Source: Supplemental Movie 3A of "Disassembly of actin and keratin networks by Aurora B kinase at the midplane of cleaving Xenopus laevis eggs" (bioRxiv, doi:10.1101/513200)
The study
The authors use undiluted, actin-intact Xenopus egg extract, and fixed eggs, to ask how the bulk cytoplasm is organised before cytokinesis, and what the chromosomal passenger complex (CPC), which contains the kinase Aurora B, does to the filament networks in it.

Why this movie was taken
It is a control reaction (no Aurora B inhibitor) for keratin. Calcium sends the extract into interphase; beads coated with anti-AURKA antibody act as microtubule organising centres from which asters grow. The extract is a cell-free layer about 20 µm thick between two coverslips, at 18-20 °C. Green: keratin (labelled anti-keratin antibody). Red: CPC (labelled anti-INCENP antibody, which also promotes CPC auto-activation). Overlap looks yellow. Microtubules are not shown here. Single panel, probably widefield with a 20x objective, as for the similar figure. Printed label: 8-48 min, probably counted from squashing and warming the extract; 19 frames, about 2.2 min apart if evenly spaced (interval not stated). Scale bar 100 µm.

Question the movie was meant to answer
How are keratin and the CPC distributed in the extract over time, and is there any spatial relation between them?

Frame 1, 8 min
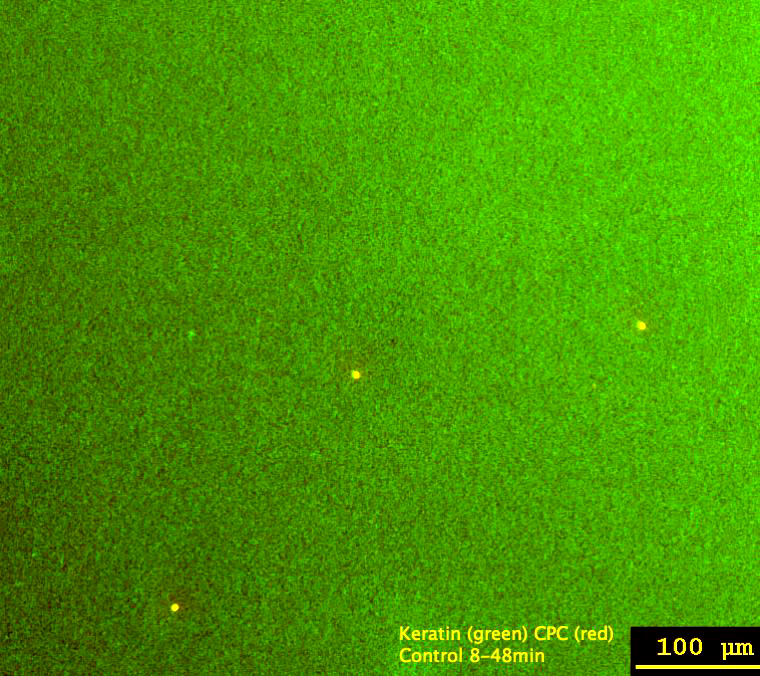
This is frog egg cytoplasm without its membrane: a thin layer of extract that keeps its tubulin, actin, keratin and CPC. Calcium mimics fertilisation and releases the cytoplasm from metaphase arrest into interphase. Asters can then grow from the anti-AURKA beads, as they do from centrosomes in the zygote. In other work on eggs and extract, neighbouring asters meet and the CPC gathers on the antiparallel microtubules between them, marking where the cleavage furrow will form (PMC7759381). In cycling egg extract the keratin meshwork disassembles in mitosis and reassembles in interphase (PMC13640693), and in other cells Aurora B phosphorylates intermediate filaments during division (PMC3861614). The experiment therefore asks whether keratin builds a network here, and whether that network differs where the CPC collects.

Asters are already growing at 8 min, and the CPC reports them faintly. Each bead sits in a disc of slightly lower CPC signal, roughly 60 µm in radius around the central bead, with a small CPC halo at the bead itself. The companion recording of this field shows EB1-labelled asters there, and a fourth aster just beyond the lower bead at the field edge. No CPC line lies between the three beads, which are roughly 235 µm from their nearest neighbours, though a very faint band may be starting beside the lower aster, facing the fourth. (The scale bar runs off the frame, so distances may be about 10% too large.)

Keratin is a fine haze with a few specks, so it is probably still soluble or in filaments too short to resolve. The beads are bright in both channels, which does not prove that keratin and CPC associate, and the broad keratin gradient probably reflects illumination or layer thickness.

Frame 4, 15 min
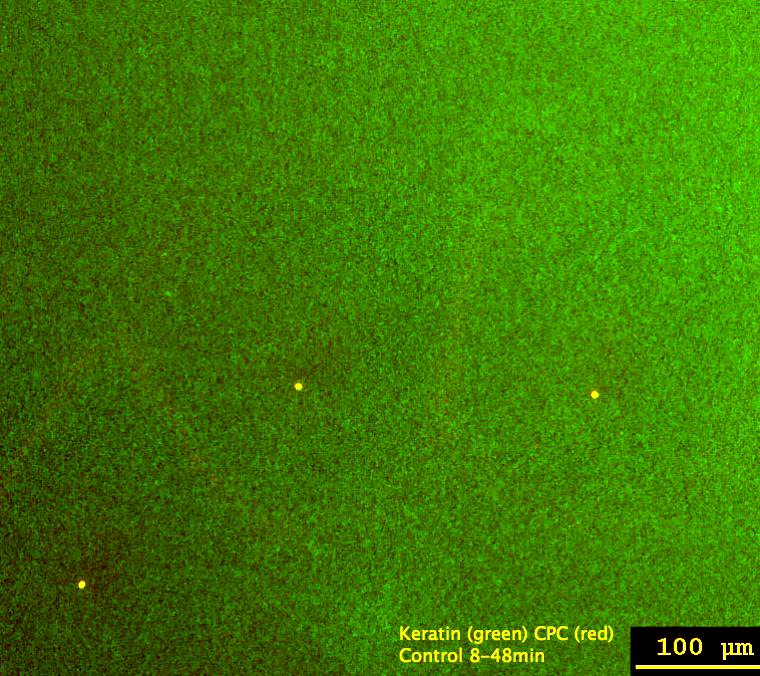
The asters have grown until they touch, and each contact recruits CPC as it is made. The CPC-poor disc around the central bead widens from about 60 µm in radius at 8 min to about 130 µm by 15 min, with a faint CPC rim, so the aster front advances at roughly 10 µm/min. Contacts form in order of distance and growth: a CPC band faces the aster beyond the lower bead by 10 min, one separates the central and lower asters by 12 min, and one separates the central and right-hand asters by 15 min. The last lies at the midpoint of its pair; the central-lower band lies somewhat nearer the central bead. All are faint, but they are continuous lines rather than scattered grains, as expected if the CPC binds antiparallel microtubules where the asters meet. The CPC halo at each bead fades over the same minutes, and the free edges of the asters carry only a weak, diffuse rim.

Keratin forms no resolvable network and no gap at the new lines. Its haze fades by a similar amount across the field, including cytoplasm the asters have not reached, which suggests bleaching or falling background. A local loss does begin at the lower bead, where keratin is about 15% below its surroundings.

The beads shift together, changing direction but keeping their spacing within about 5%, so the whole layer is drifting and the asters are not yet clearly moving apart.

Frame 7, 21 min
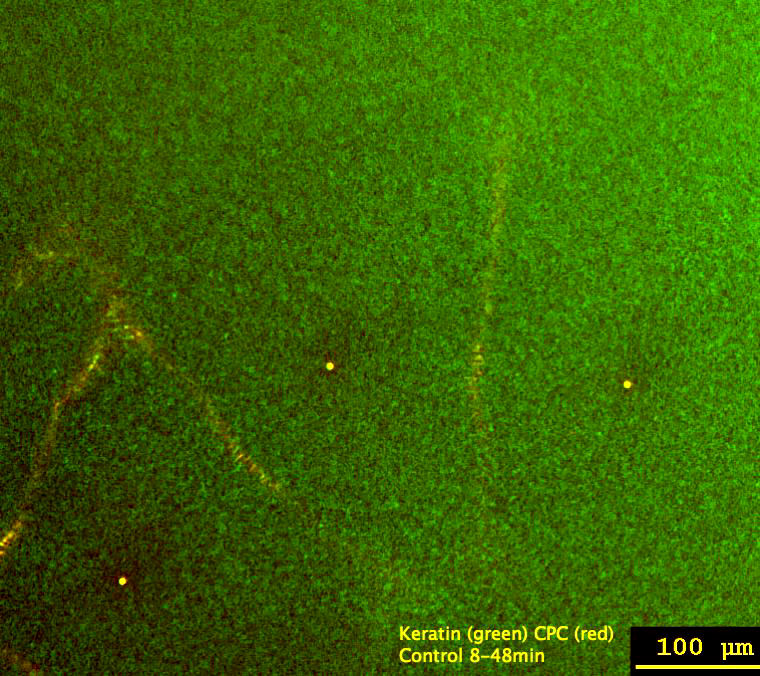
Neighbouring asters now hold firm boundaries between their territories, and the CPC sharpens on them. Between 15 and 21 min the CPC lines rise from about 20% to 70-90% above background. One lies almost exactly midway between the central and right-hand beads; another between the central and lower beads lies nearer the central one, about 42% of the way across. A third meets the latter beyond the lower bead, and by 21 min an arm continues past that junction and curves around the aster outside the field. The free CPC rim of the central aster keeps moving outward beyond its neighbours, at roughly 10 µm/min, so the aster stops growing only where it meets another.

By 21 min parts of the lines break into short bars running across the boundary, about 10 µm apart. These are probably antiparallel microtubule bundles carrying CPC, and Aurora B auto-activation could help concentrate it there. The antibody may strengthen this recruitment.

Keratin shows no gap at the boundaries; it is as bright beside the lines as deeper in the asters. Its haze is beginning to coarsen slightly, and it is now thinner around each bead, most at the lower one, so local loss starts at the aster centres before the boundaries. Some bars also have keratin signal, but channel bleed-through could explain it. Bead spacing holds near 240 µm, so the asters form boundaries with little separation yet.

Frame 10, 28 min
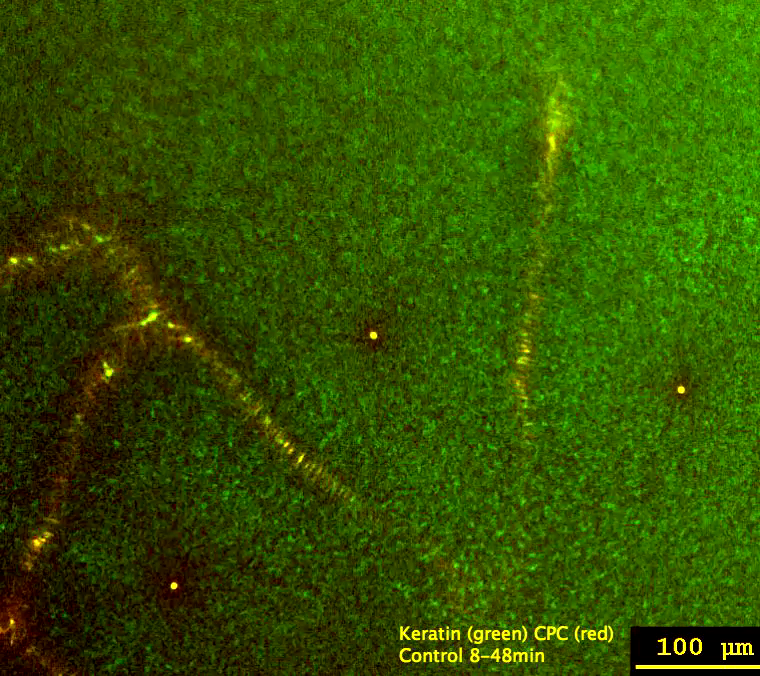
The asters have begun to push or be pulled apart while their boundaries mature. Between 21 and 28 min the central bead moves away from both neighbours, from about 240 to 252 µm and 258 µm, while those two stay about 437 µm apart, so this is not just layer drift. Microtubule sliding, dynein pulling or actomyosin could drive it; in similar extract dynein and actomyosin both contribute (PMC7759381). Bulk flow is also possible.

The CPC lines brighten and organise into ladders of short cross-bars, consistent with microtubules being bundled. Faint CPC grains also appear roughly equidistant from all three beads, where the boundaries should converge.

Keratin is probably assembling: within the asters its haze coarsens into short flecks, clearest by 26-28 min, though not yet a continuous network. At the same time it starts to thin beside the CPC. Along the central-lower boundary, keratin on both flanks falls from level with the aster interiors at 21-24 min to roughly 17% below them at 28 min; along the younger central-right boundary the dip is only just appearing. Loss on both sides of the line is not what the illumination gradient would give. The gap thus follows CPC arrival by about 15 min, and it could reflect disassembly or transport. Keratin also keeps dimming around the beads. Some clumps at the boundaries, especially the junction, are relatively keratin-rich, so bleed-through alone explains them poorly; trapped keratin or antibody aggregates are possible.

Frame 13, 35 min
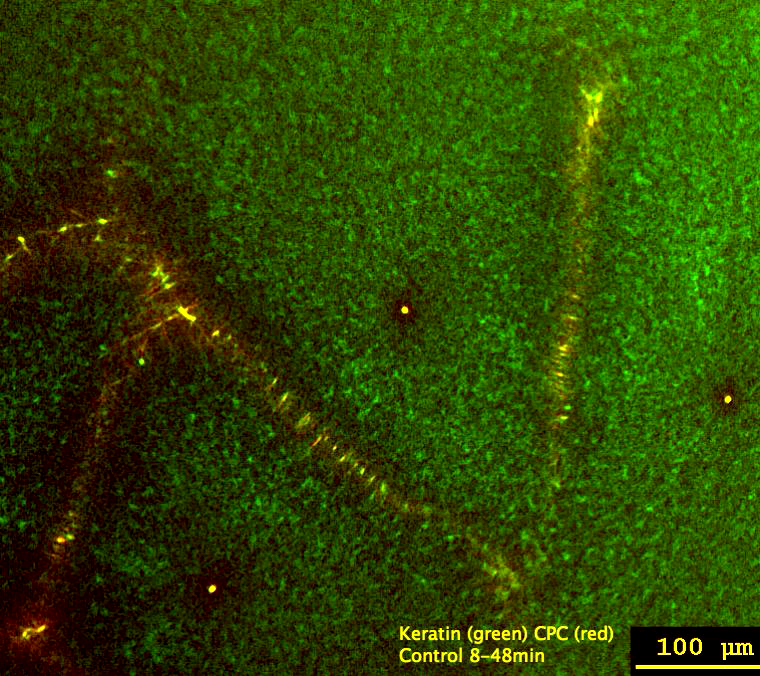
The asters keep separating at a steady pace: the central bead moves from about 252 to 270 µm from the right-hand bead and from 258 to 273 µm from the lower one, roughly 2-3 µm/min. The boundaries mature as they do so. Along the central-lower boundary the CPC bars stand out more sharply from the line between them, while their spacing stays near 10 µm and their number falls only slightly, so CPC is concentrating on existing bundles; some neighbouring bundles may merge. CPC also fills in near the point equidistant from all three beads, supporting a boundary junction there. At the other junction, fine CPC-rich strands fan out around bright clumps.

Keratin flecks coarsen further inside the asters, supporting assembly, though a continuous network is not resolved. The keratin gap now flanks both lines on both sides: keratin beside the CPC is about 30% below the aster interiors at the central-lower boundary and about 17% below at the central-right one, and the thinned strip reaches roughly 35 µm from each line. Aurora B could locally disassemble keratin there, or separating asters could carry it away; this control alone cannot distinguish them. The dimmest side, around the leftmost boundary, is still confounded by the broad intensity gradient. Keratin signal on the CPC bars does not fall with the flanks. It grows relative to the CPC signal, which fixed bleed-through would not do, so some keratin probably stays on the lines.

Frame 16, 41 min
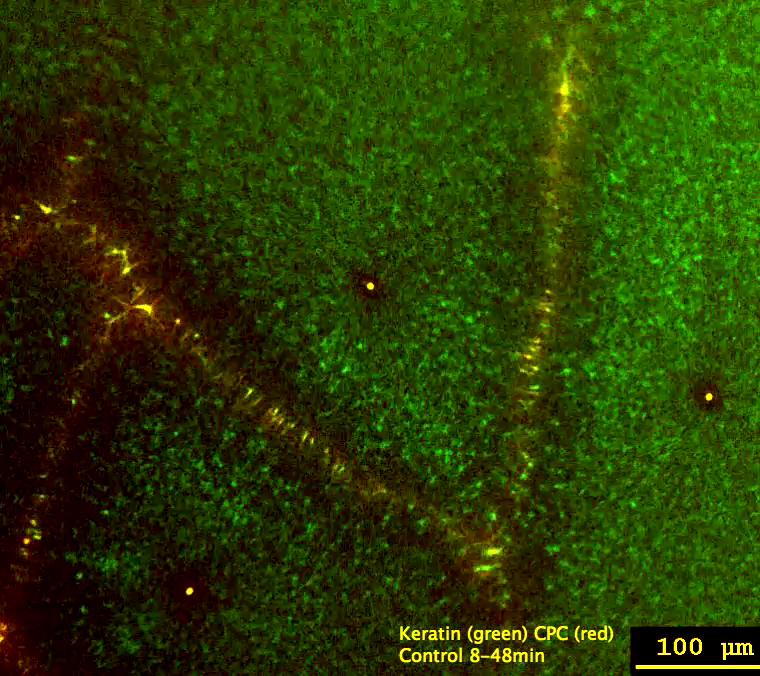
The asters keep moving apart without losing their boundaries: between 35 and 41 min the central bead separates steadily from the right-hand bead (270 to about 287 µm) and from the lower one (273 to about 286 µm). The CPC line between the central and right-hand beads still passes through their midpoint, so the boundary is being repositioned by both asters.

Where the three asters abut, diffuse CPC grains condense by 39 min into a few bright bars. They point from the lower toward the right-hand aster, as expected for antiparallel bundles linking that pair, and CPC now nearly bridges the gap to the central-right line. A new column of CPC bars also extends past the leftmost junction, so the central aster has probably met yet another aster outside the field.

Keratin dims further on both sides of the central-right line, to about 25% below the aster interiors and against the illumination gradient, which strengthens the case for a real gap. Keratin recovers only about 45 µm from the line on each side. That strip is about twice as wide as the 45 µm of separation since 21 min, but it is only partly emptied, so asters carrying keratin away could still contribute alongside local disassembly by Aurora B. Keratin flecks look coarser within the asters, although compression may exaggerate this.

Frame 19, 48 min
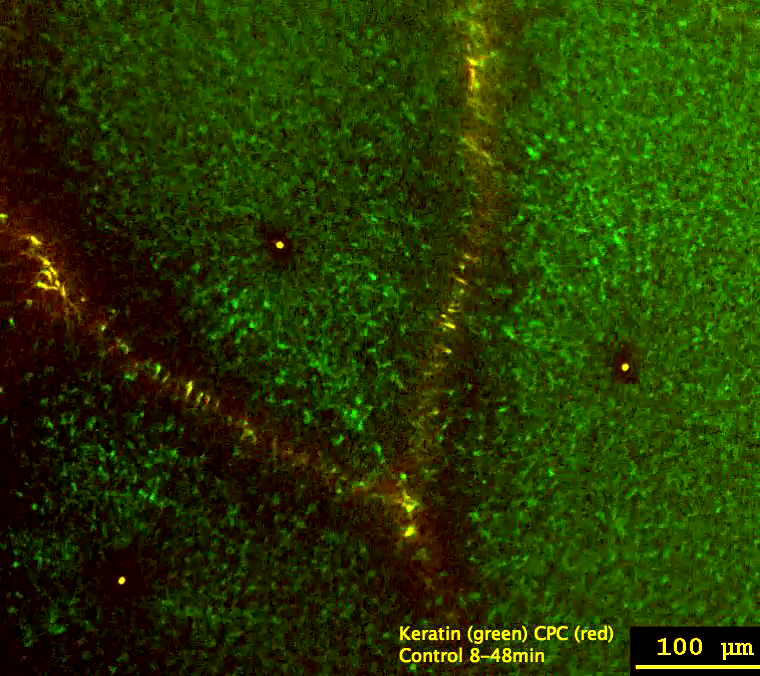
The whole layer drifts about 70 µm, fastest after 44 min, and the keratin-poor strips travel with the CPC boundaries. Keratin flecks of the lower aster also move into space that was dark beside the leftmost boundary at 41 min. This largely answers the earlier illumination worry: the keratin gaps belong to the cytoplasm, although a shallow gradient remains.

The asters still separate, but unequally. The central bead slows relative to the right-hand bead (288 to about 296 µm) while holding its pace from the lower one (286 to about 300 µm). The CPC line still lies near the midpoint of both pairs.

Where the three asters abut, the CPC bars gather into clumps by 46 min, and CPC haze extends between the lower and right-hand asters. At the other junction, the branched CPC strands draw into a compact cluster, perhaps through motor-driven bundling or actomyosin contraction.

Keratin ends as coarse flecks inside each aster, without a resolved network across the boundaries. Whether Aurora B disassembles it or separating asters carry it away needs the inhibitor comparison.

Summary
Activated egg cytoplasm divides itself into aster territories without a cell membrane. Asters grow from the three beads: microtubules are unlabelled here, but CPC-poor discs around the beads widen at roughly 10 µm/min, and the companion recording of this field shows EB1-labelled asters in the same places. CPC lines appear as each pair meets: beside the lower aster by 10 min, between the central and lower asters by 12 min, and between the central and right-hand asters by 15 min, probably where antiparallel microtubules overlap. From 21-28 min these lines become ladders of cross-bars about 10 µm apart that gain contrast, consistent with bundling. By 39-41 min CPC bars also form where the three asters abut.

After the boundaries form, the central bead moves from about 240 µm to nearly 300 µm from each neighbour by 48 min, while the CPC lines stay near the midpoints. Microtubule sliding, dynein, actomyosin or bulk flow could drive this. Keratin coarsens gradually from about 15-21 min into flecks that are clear by 26-28 min, probably by assembly. It thins beside the central-lower CPC line from about 28 min and beside the central-right line from about 30 min. These gaps deepen, widen and move with the boundaries during the late drift.

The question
The movie answers the distribution question clearly: the CPC goes from dispersed (8 min) to lines between asters (10-15 min onward), while keratin goes from haze to flecks inside asters. There is also a clear spatial relation. Keratin becomes sparse in strips flanking the CPC lines, by 48 min about 35% below the aster interiors along one line and by more along the other, extending roughly 50 µm to each side. The CPC comes first, by about 15 min at each boundary. Keratin is not excluded from the line itself: the bars keep keratin signal that grows relative to CPC, which fixed bleed-through would not do. Retained keratin or antibody aggregates could explain it; a thin layer of keratin aggregates also remains at the midplane in cycling extract (PMC13640693).

This movie alone cannot show cause: Aurora B could disassemble keratin, or separating asters could carry it away. In the paper's Aurora B inhibitor movie, from a different experiment, a tracked bead pair moves apart about 1.5-fold, yet no CPC line or keratin gap forms between them. That favours a requirement for Aurora B activity or CPC recruitment over separation alone, though much of that separation came before keratin had coarsened. (The scale bar is cut by the frame edge, so all distances may be about 10% too large.)

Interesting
1. Separation is selective. The lower and right-hand beads stay roughly 440 µm apart throughout, while the central bead leaves both. Pairs may separate only after sharing an extended boundary; flow or unseen asters could also explain it. Confidence is moderate for the pattern, low for the cause. Test: track many bead pairs with labelled microtubules, with and without kinesin, dynein or myosin-II inhibitors.

2. Keratin is also sparse in a halo around each bead, without a surrounding CPC line. It begins at 15-19 min, before the boundary gaps, and by 41-48 min is half-depleted at roughly 10-15 µm and reaches about 30 µm, further at the lower bead. Similar halos form in the inhibitor movie, so they do not need Aurora B activity. Outward transport or exclusion by dense microtubules is likely, and bead-bound AURKA is possible. Confidence is high for the halo, low for the cause. Test: use non-nucleating beads, nocodazole and an AURKA inhibitor.

3. Coarse keratin flecks at 41-48 min are prominent in the central aster on the side facing its neighbours, its trailing side. Keratin may lag behind the moving aster, or assemble unevenly. Confidence is low because illumination and layer thickness vary. Test: track keratin flecks and microtubules together, and photobleach patches on both sides.

